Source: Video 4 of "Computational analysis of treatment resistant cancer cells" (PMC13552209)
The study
The author tracks growing microtubule tips in living cells by software and compares microtubule dynamics between cell types, gene perturbations and drug treatments. One part concerns the tumour suppressor pVHL and the kinase GSK3.

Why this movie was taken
It probably shows a human RPE-1 (immortalised retinal pigment epithelial) cell carrying a short-hairpin RNA against VHL (shVHL); the citation could also cover the non-silencing control. The growth condition is not given. Microtubule tips are labelled with GFP-tagged EB3, which binds growing plus ends as bright comets (greyscale). White, green and red lines are an overlay, presumably ClusterTrack output; the software links growth tracks and infers pauses and shortening, but no colour key is given. The overlay looks the same in the first and last frames. Single panel; by the stated protocol, 125 frames 0.5 s apart, about 1 min. No scale bar.

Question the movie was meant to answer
How do microtubule tips behave in these cells, and does pVHL level affect their dynamics?

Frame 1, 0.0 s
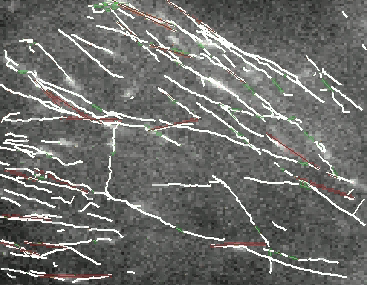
This is a region of a living cell, probably an RPE-1 cell depleted of pVHL, with its microtubules mid-growth. Microtubules are tubulin polymers that lengthen mainly at their plus ends by adding GTP-tubulin. EB3 recognises the young, still stabilised lattice there and lets go as the tubulin matures, so each growing end carries a short comet with a fading tail. When the protective cap is lost the microtubule shrinks (catastrophe), and regrowth is rescue. EB3 leaves ends that stop growing, so pauses and shortening can only be inferred by linking successive growth tracks. In other work, pVHL binds microtubules, protects them from catastrophe and favours rescue, while GSK3 phosphorylation weakens this stabilising action; the experiment asks whether losing pVHL changes these dynamics.

Several ends are growing now: EB3 forms bright, elongated patches, the clearest lying along a central track. The microtubules mostly run in a shared direction, since the tracks are near-parallel and some overlap, suggesting successive tips follow common paths; a few cross steeply. Because the overlay apparently summarises the whole minute, it does not show events completed by now. Growth direction and speed cannot be read from one frame, and without a control neither can a pVHL effect.

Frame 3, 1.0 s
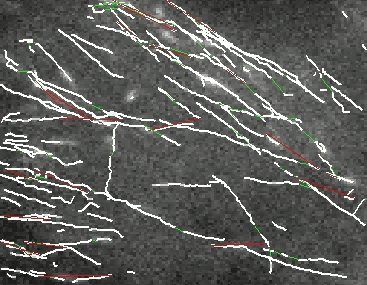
Microtubules are lengthening along their shared axis, and the clearly displaced EB3 comets mostly move the same way. The brightest comet, on a track in the middle of the dense array, the one on the isolated oblique track beside the converging bundle, and several others each advance by less than about a comet length, with their faint tails trailing behind. This gives the growth direction that one frame could not: these neighbours share polarity, not just orientation. In many interphase cells such plus ends grow away from the centrosome, so they may be heading toward the cell periphery, but neither landmark is visible.

One separate EB3 spot brightens while barely moving. EB3 may be accumulating on an end that is starting or resuming growth; a tip coming into focus would look similar. A comet on a short track dims, but one second is too brief to call a pause or catastrophe, and no pVHL effect can be inferred yet.

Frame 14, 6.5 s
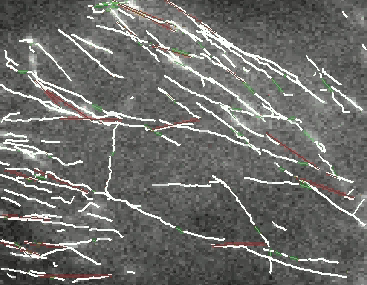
Microtubule growth is sustained through this interval, and most EB3 comets keep the shared polarity seen earlier. The brightest plus end of the dense array keeps adding tubulin, carrying its comet about three comet lengths along its track. On the isolated oblique track the comet travels from one end almost to the other, so that microtubule grew without an obvious stop.

Growing ends can also change course. One comet leaves the far end of the converging bundle and turns steeply toward the end of that oblique track. Another climbs the upper part of the steep track and, by about 4 s, bends into the bundle and joins its common direction. Tips probably turn by following other microtubules or deflecting off structures not labelled here.

The nearly stationary spot brightens further, then fades by about 4 s, which weakens the idea that it was starting sustained growth. EB3 may have left an end that paused or underwent catastrophe, or the tip left focus. The whole field is brighter at 6.5 s, so brightness alone does not show more EB3 binding.

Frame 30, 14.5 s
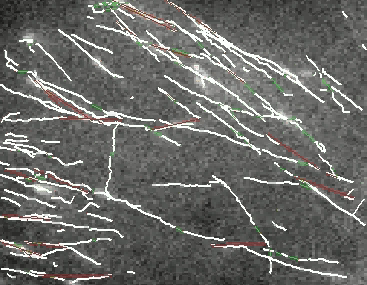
New microtubule ends grow along paths that earlier tips used, so growth is renewed within a shared array. In the dense array, a fresh EB3 comet covers the stretch that the brightest tip crossed earlier, while another on a neighbouring path closes on it; by 14.5 s their EB3 has almost merged, so two ends now grow nearly side by side.

Another comet appears by about 8 s on the long track that meets the foot of the steep one (the central track), and advances at a fairly steady pace. By 14.5 s it has just passed the branch point and continues straight, not up the steep track, so tips meeting a branch need not turn there. A further growing end occupies the longer of the two neighbouring oblique tracks, heading the same way.

Below the central track, a diffuse EB3 patch moving in the common direction resolves into two parallel comets at about 10–13 s and closes up again by 14 s. It is probably two ends growing together, and the breaks between the short tracks drawn there need not mean pauses.

At the end of the steep turn, EB3 stays bright for several seconds with little advance, perhaps from slow growth or successive arriving tips. EB3 disappears from the short track beside the bundle after about 12 s, which fits a pause, catastrophe or loss of focus.

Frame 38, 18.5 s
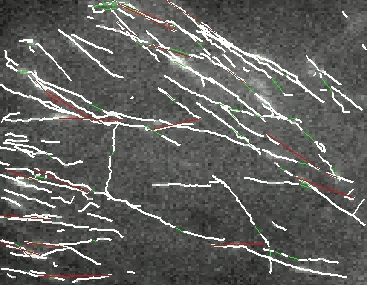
EB3 weakens at some microtubule ends while neighbours keep adding tubulin, so each tip behaves largely on its own. In the dense array, two bright EB3 patches each advance about two comet lengths in the common direction; one of them is the pair of tips that ran together, now too close to tell apart. The patch below the central track, where two ends also closed up, keeps moving as one compact signal.

Other ends emerge. From about 17 s a faint comet leaves the converging bundle along its near-horizontal branch, and another gathers on a short track below the compact patch, then moves the same way. They could be rescued microtubules, new ones, or tips entering focus. A third advances on the long track at the far end of the central path; it has travelled in from near the field's edge, so it was already growing.

EB3 falls by about half at the steep-turn end but does not disappear. The comet past the branch point also dims, yet it can still be followed moving on, so in this case dimming did not mean that growth had stopped. EB3 loss shows only that growth is no longer seen, so shrinkage remains inferred.

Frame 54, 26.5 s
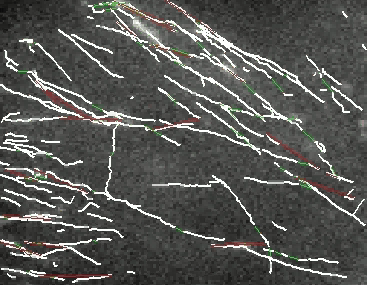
Plus ends in the dense array keep adding tubulin for the whole 8 s. The brighter EB3 patch advances several comet lengths in the common direction and ends as a long streak. The second follows the same way on a neighbouring path but becomes fainter. A long streak could mean fast growth, slow maturation of the new lattice or overlapping tips; since this patch formed where two comets ran together, overlap is the likeliest. The second tip advances without an obvious stop through a stretch drawn in a different overlay class, so that mark may belong to another tip or time.

Another growing end moves into the converging bundle from its far side while the earlier comet continues out along the near-horizontal branch, so successive tips again use this corridor. The compact patch below the central track leaves the field still moving, which ends our view of it but not necessarily its growth.

On the long track beyond the central path, one end grows throughout: its comet dims at about 25 s as it nears the central track, but keeps advancing, somewhat more slowly. Near the array below the bundle, a small EB3 spot appears at about 26 s and stays put, perhaps a slow or newly growing end.

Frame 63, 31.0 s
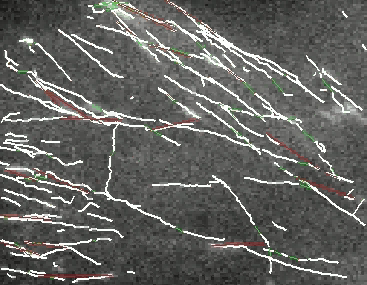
Microtubule growth continues in the shared direction, with fresh plus ends replacing those that move on. In the dense array, the long EB3 streak advances to a knot of short tracks, where signal builds ahead of its trailing remnant by 31 s. The knot may mark slow growth or several tips meeting, and a stop is not yet shown. The second patch moves the same way behind it, with a fainter one in between.

A comet emerges on the short oblique track beside the array at about 28–29 s, then moves along it, fitting a rescue, a resumed tip or one entering focus. Two diffuse EB3 patches also enter the field side by side and travel in the common direction, probably separate growing ends partly out of focus.

In the converging bundle, broad EB3 separates into two comets by about 28 s and both advance, one behind the other, so two ends had been growing close together there. Other ends barely move. The small spot below the bundle holds its place, EB3 still bound, until about 30 s and is only starting to shift by 31 s. EB3 also brightens again in place at the steep-turn end. EB3 held on a static end fits very slow growth or tip turnover rather than a shrinking microtubule.

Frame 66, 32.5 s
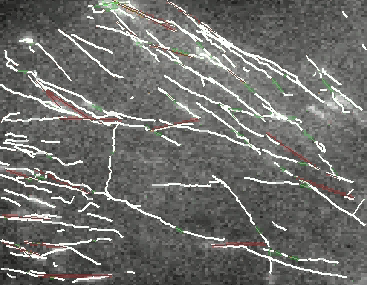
Plus ends keep adding tubulin with the same polarity as before, and one that had been nearly still now takes off. The small EB3 spot below the bundle leaves its place and becomes a streak in the common direction, covering more than a comet length by 32.5 s. Because EB3 marked the end while it was still, this is best read as a slow, paused or newly nucleated end switching to fast growth; where that microtubule came from is not visible.

The two diffuse EB3 patches that entered side by side both advance, and the gap between them is clearer by 32.5 s, supporting the idea that they are separate growing ends. In the dense array, another comet runs into a meeting point of several tracks and is compact and bright there by 32 s. With little advance in the last half second, it may be slowing, overlapping another tip or coming into better focus.

The second bright patch also moves on and gains signal, while the comet on the short oblique track creeps forward, more faintly. At the knot, the trailing streak shortens as its EB3 draws into the tracks ahead, which fits continued growth, though a pause is not excluded.

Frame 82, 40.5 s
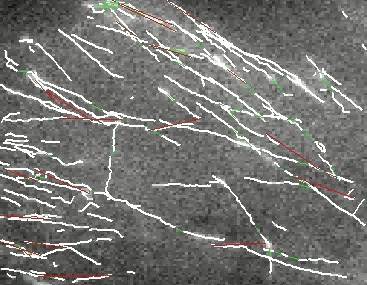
Microtubules keep growing in the shared direction, but one end now grows steeply across it. It enters from the field's lower edge, climbs toward the long path at the far end of the central track, slows a little there at about 37–38 s, then grows on past it by 40.5 s. Meeting that path did not end its growth.

Near that crossing, the end on the long path had faded to a faint, diffuse signal at 33–35 s. EB3 brightens there again at about 36 s, close to where it had dimmed, then runs along the central track as a clear streak. The same microtubule probably slowed and sped up, although a tip leaving and re-entering focus could look similar.

From the area of the two diffuse EB3 patches, a comet advances little until about 36.5 s, then moves steadily along a long outer track and is sharp by 40.5 s. In the dense array, a comet appears at about 35 s and advances through a stretch drawn in a different overlay class. EB3 there shows growth, whatever that mark infers for another tip or time.

The bright comet at the track meeting point shifts onto a near-horizontal branch and dims by 36.5 s, so the earlier crowding was not a lasting stop. At the steep-turn end EB3 weakens but stays visible.

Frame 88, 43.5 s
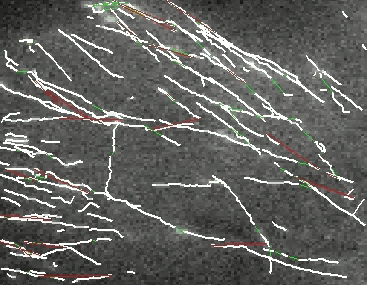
Individual plus ends now change pace differently within the shared array. On the central track, a growing end carries its EB3 streak forward until about 42 s, then barely advances, and EB3 contracts into a compact, dimming spot. This is the clearest candidate yet for a slowdown or pause: as tubulin addition slows, older lattice keeps maturing and releasing EB3, so the comet should shorten. The spot sits where the overlay changes class, consistent with an inferred pause, although no key confirms this.

Other ends keep growing. The comet on the long outer track continues in the common direction but becomes fainter and broader, while a diffuse patch in the dense array creeps the same way. By 43.5 s, EB3 gathers beside the knot of tracks, probably on an arriving or resuming tip.

EB3 also fades at the track meeting point and at the near end of the isolated oblique track. The field is darker at 43.5 s, so dimming alone does not establish catastrophe.

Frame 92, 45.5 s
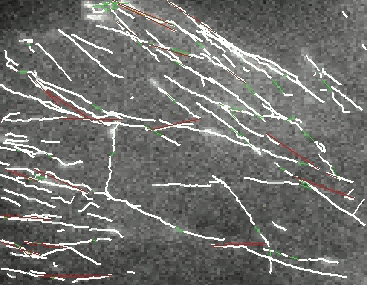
Several plus ends keep growing in the common direction, while the central tip now looks arrested. Its compact EB3 spot fades without moving, even though the field brightens by 45.5 s. This strengthens the case that tubulin addition stopped there, but EB3 loss cannot separate a pause from catastrophe, and drift out of focus remains possible.

In the dense array, a diffuse patch advances steadily at every step, and the EB3 beside the knot moves on and brightens, which favours an arriving tip over a stalled one. Another comet slides past the drawn end of its short oblique track, then slows; a track ending in the overlay therefore need not mean growth ended. On the branch feeding the converging bundle, a broad EB3 patch advances toward the bundle at a typical pace and sharpens into a streak.

A new comet emerges where the steep track meets the bundle. It is already moving, out of the bundle and onto the steep track, so this end grows across the bundle rather than along it. Another EB3 spot appears at the end of a lower track, probably a resumed end or a tip entering focus.

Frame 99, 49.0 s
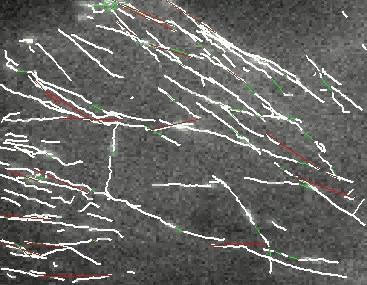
Plus ends keep growing, with successive tips sharing tracks. On the branch feeding the converging bundle, the EB3 streak advances at each step and reaches the junction ahead, so this end is adding tubulin steadily. In the dense array, one comet moves on in the common direction while a second appears behind it on the same group of tracks. On the oblique track beyond the central path, the end that grew steeply across that path earlier had faded to a dim comet; by 49.0 s it is bright and advancing faster.

The steep-track comet continues along its track, away from the bundle and toward the central track. In the first seconds another end climbed this same stretch toward the bundle, so ends of opposite polarity have used this path, at different times.

The comet that slowed beyond its drawn track fades by 48.5 s, as does the spot on the lower track. The field also darkens, so pause, catastrophe and focus loss remain unresolved for these.

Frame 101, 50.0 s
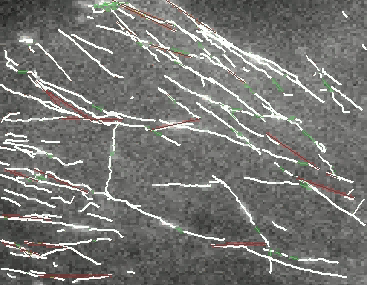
Several plus ends keep adding tubulin with the shared polarity. On the central track, EB3 gathers into a clear streak and moves past a short stretch of a different overlay class. Growth restarted less than a comet length beyond where the tip stopped. No comet came up the track behind it, a tip growing unseen would have reappeared farther ahead, and regrowth after shrinkage would normally start farther back. The best reading is one microtubule that paused for about 5 s and resumed, though a very short catastrophe and rescue cannot be excluded.

The comet on the oblique track beyond the central path advances at each step, as does one in the parallel tracks below the steep track, where its EB3 stretches into a brighter streak. On the branch feeding the bundle, the streak also moves on.

On a middle path of the dense array, EB3 concentrates into a distinct spot by 49.5 s. Its tip was already advancing and continues, more slowly than most of its neighbours. The steep-track comet dims with little further advance, perhaps slowing. The whole field brightens, so only displacement is firm evidence of growth.

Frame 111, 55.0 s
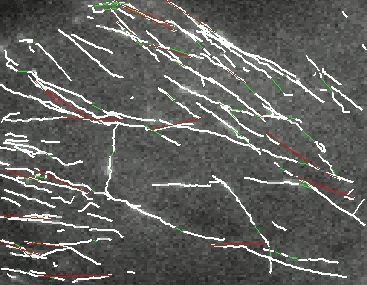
Most growing ends keep adding tubulin in the common direction, while the steep-track end resumes a faster pace the other way. Its EB3 spot stays dim and slow until about 53 s, brightens abruptly by 53.5–54 s, and moves farther from the bundle toward the central track. Brightening together with faster displacement fits renewed tubulin addition better than a change of focus alone.

The central tip advances steadily, as expected of an end that has left its pause. The tip on the array's middle path also keeps moving, at about two-thirds of the pace of the fastest neighbours.

The streak feeding the bundle becomes broader and dimmer after about 53 s and slows, but it does not stop. On the oblique track beyond the central path, the comet also slows and dims after about 52 s while still advancing. EB3 weakens at the steep-turn end without disappearing. In each case EB3 falls without proof that growth ended, so a dimmer comet here is not a sign of catastrophe.

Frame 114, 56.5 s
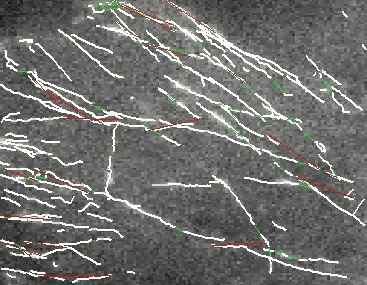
Plus ends running in different directions keep adding tubulin, and two now converge on the same branch point. The steep-track comet continues away from the bundle, so its growth against the route of the early climbing tip is sustained. The central tip keeps advancing toward the junction in the common direction while its EB3 streak weakens somewhat, perhaps from a change in focus; neither has reached the junction.

In the dense array, the two lower comets and one near its far end advance the common way, the last brightening into a streak. A fainter comet becomes distinct on the short oblique track by 56.0 s and edges along it, probably a resumed or refocused end.

Beside the bundle, the broad, dim signal is the feeding streak still moving forward, about half a comet length in this interval, so that end did not undergo catastrophe when its EB3 weakened. The field also brightens, making intensity weak evidence.

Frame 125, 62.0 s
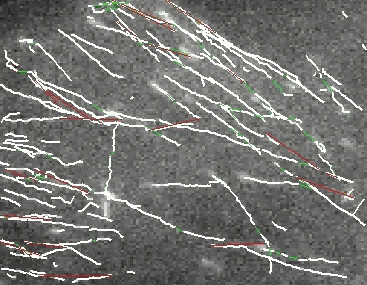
Two plus ends growing in different directions reach the same branch point, and one crosses the other's path. The steep-track comet arrives at about 59 s, then continues straight across the central track and leaves its drawn path as a long streak by 62 s. Its leading edge advances roughly one and a half times faster after the junction than in the 5 s before. In other cells EB comet length rises in step with growth rate (PMC13322201), so the long streak fits faster growth, though overlap at the junction could exaggerate its length. EB3 remaining there is probably the central tip, which slows from about 58 s and reaches the junction by about 61 s; whether it passes is not shown.

The signal beside the bundle sharpens into a streak and advances into the bundle through about 61 s, its fastest stretch. This end has grown continuously despite dimming, so its earlier EB3 loss was neither a stop nor a catastrophe.

In the dense array, the lower comets advance to or past their drawn track ends. Farther back, one comet brightens at about 58 s, advances more than a comet length, then fades. The minute shows sustained, individually variable growth, but without a control it cannot reveal a pVHL effect.

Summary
Microtubules lengthen by adding GTP-tubulin at their plus ends. EB3 binds the young lattice and leaves as it matures, so a moving comet marks growth, while a vanished comet could mean pause, catastrophe or focus loss.

Most plus ends in this cell region, about nine in ten of those that could be followed moving, grew the same way, so neighbouring microtubules share polarity. They may be heading for the periphery, but no landmark confirms it. Tips reused paths: two crossed the same stretch of the dense array (0–6.5 and 11–14.5 s), and two passed along the central track toward its branch point (8–14.5 and 53–61 s).

Tips also changed pace individually. One end can be followed along the central path for most of the movie: it grew in from the field's edge, weakened at about 31–35 s, stopped at about 43 s while neighbours advanced, and resumed from nearly the same place at about 48 s. Another EB3 spot sat still from about 26 to 30 s, then set off at full pace. At the steep turn EB3 stayed in one place from about 8 s to the end. On the steep track, one end climbed into the bundle in the first seconds and another grew down the same stretch from 44 s, so this path held both polarities.

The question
The movie answers the first half partly and the second not at all. Plus ends in this cell grow persistently, mostly in one direction, typically by a third to two-thirds of a comet length each second, with individual slowing and at least one probable pause (43–48 s). Several comets dimmed yet kept moving (18.5, 24–26 and 53–57 s), so loss of EB3 brightness alone overstates stops. Catastrophe and rescue are not directly visible, because EB3 leaves ends that are not growing, and the unchanging overlay has no key. Without a scale bar I cannot give absolute speeds. A pVHL effect needs matched control cells, confirmed knockdown and many tracks per condition; even this cell's shVHL identity is inferred.

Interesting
First, the central tip stops for about 5 s and restarts less than a comet length farther on. No tip comes up behind it, and regrowth after shrinkage would normally start farther back, so I am fairly confident it is one microtubule that paused; a very short shrinkage is not excluded. The cause is unknown: a local obstacle, a pausing factor or chance. Tubulin imaging with labelled actin or adhesions would show whether stops recur at particular structures.

Second, two steeply growing ends cross paths used by other tips and carry on (37–40 s and 59–62 s). The crossings are fairly certain in projection, but the microtubules may lie at different depths. The second end also speeds up as it crosses and its comet lengthens. Fast volumetric imaging, measuring speed and comet length at many crossings, would test whether crossing changes growth.

Third, successive tips follow the same paths, and the steep path is used in both directions. Same-direction reuse could be guidance along existing microtubules or one microtubule regrowing; growth both ways requires at least two microtubules of opposite polarity there. I am confident the paths are reused, but not why. Imaging tubulin together with EB3 would show whether an older microtubule is present and whether it shrinks between comets.

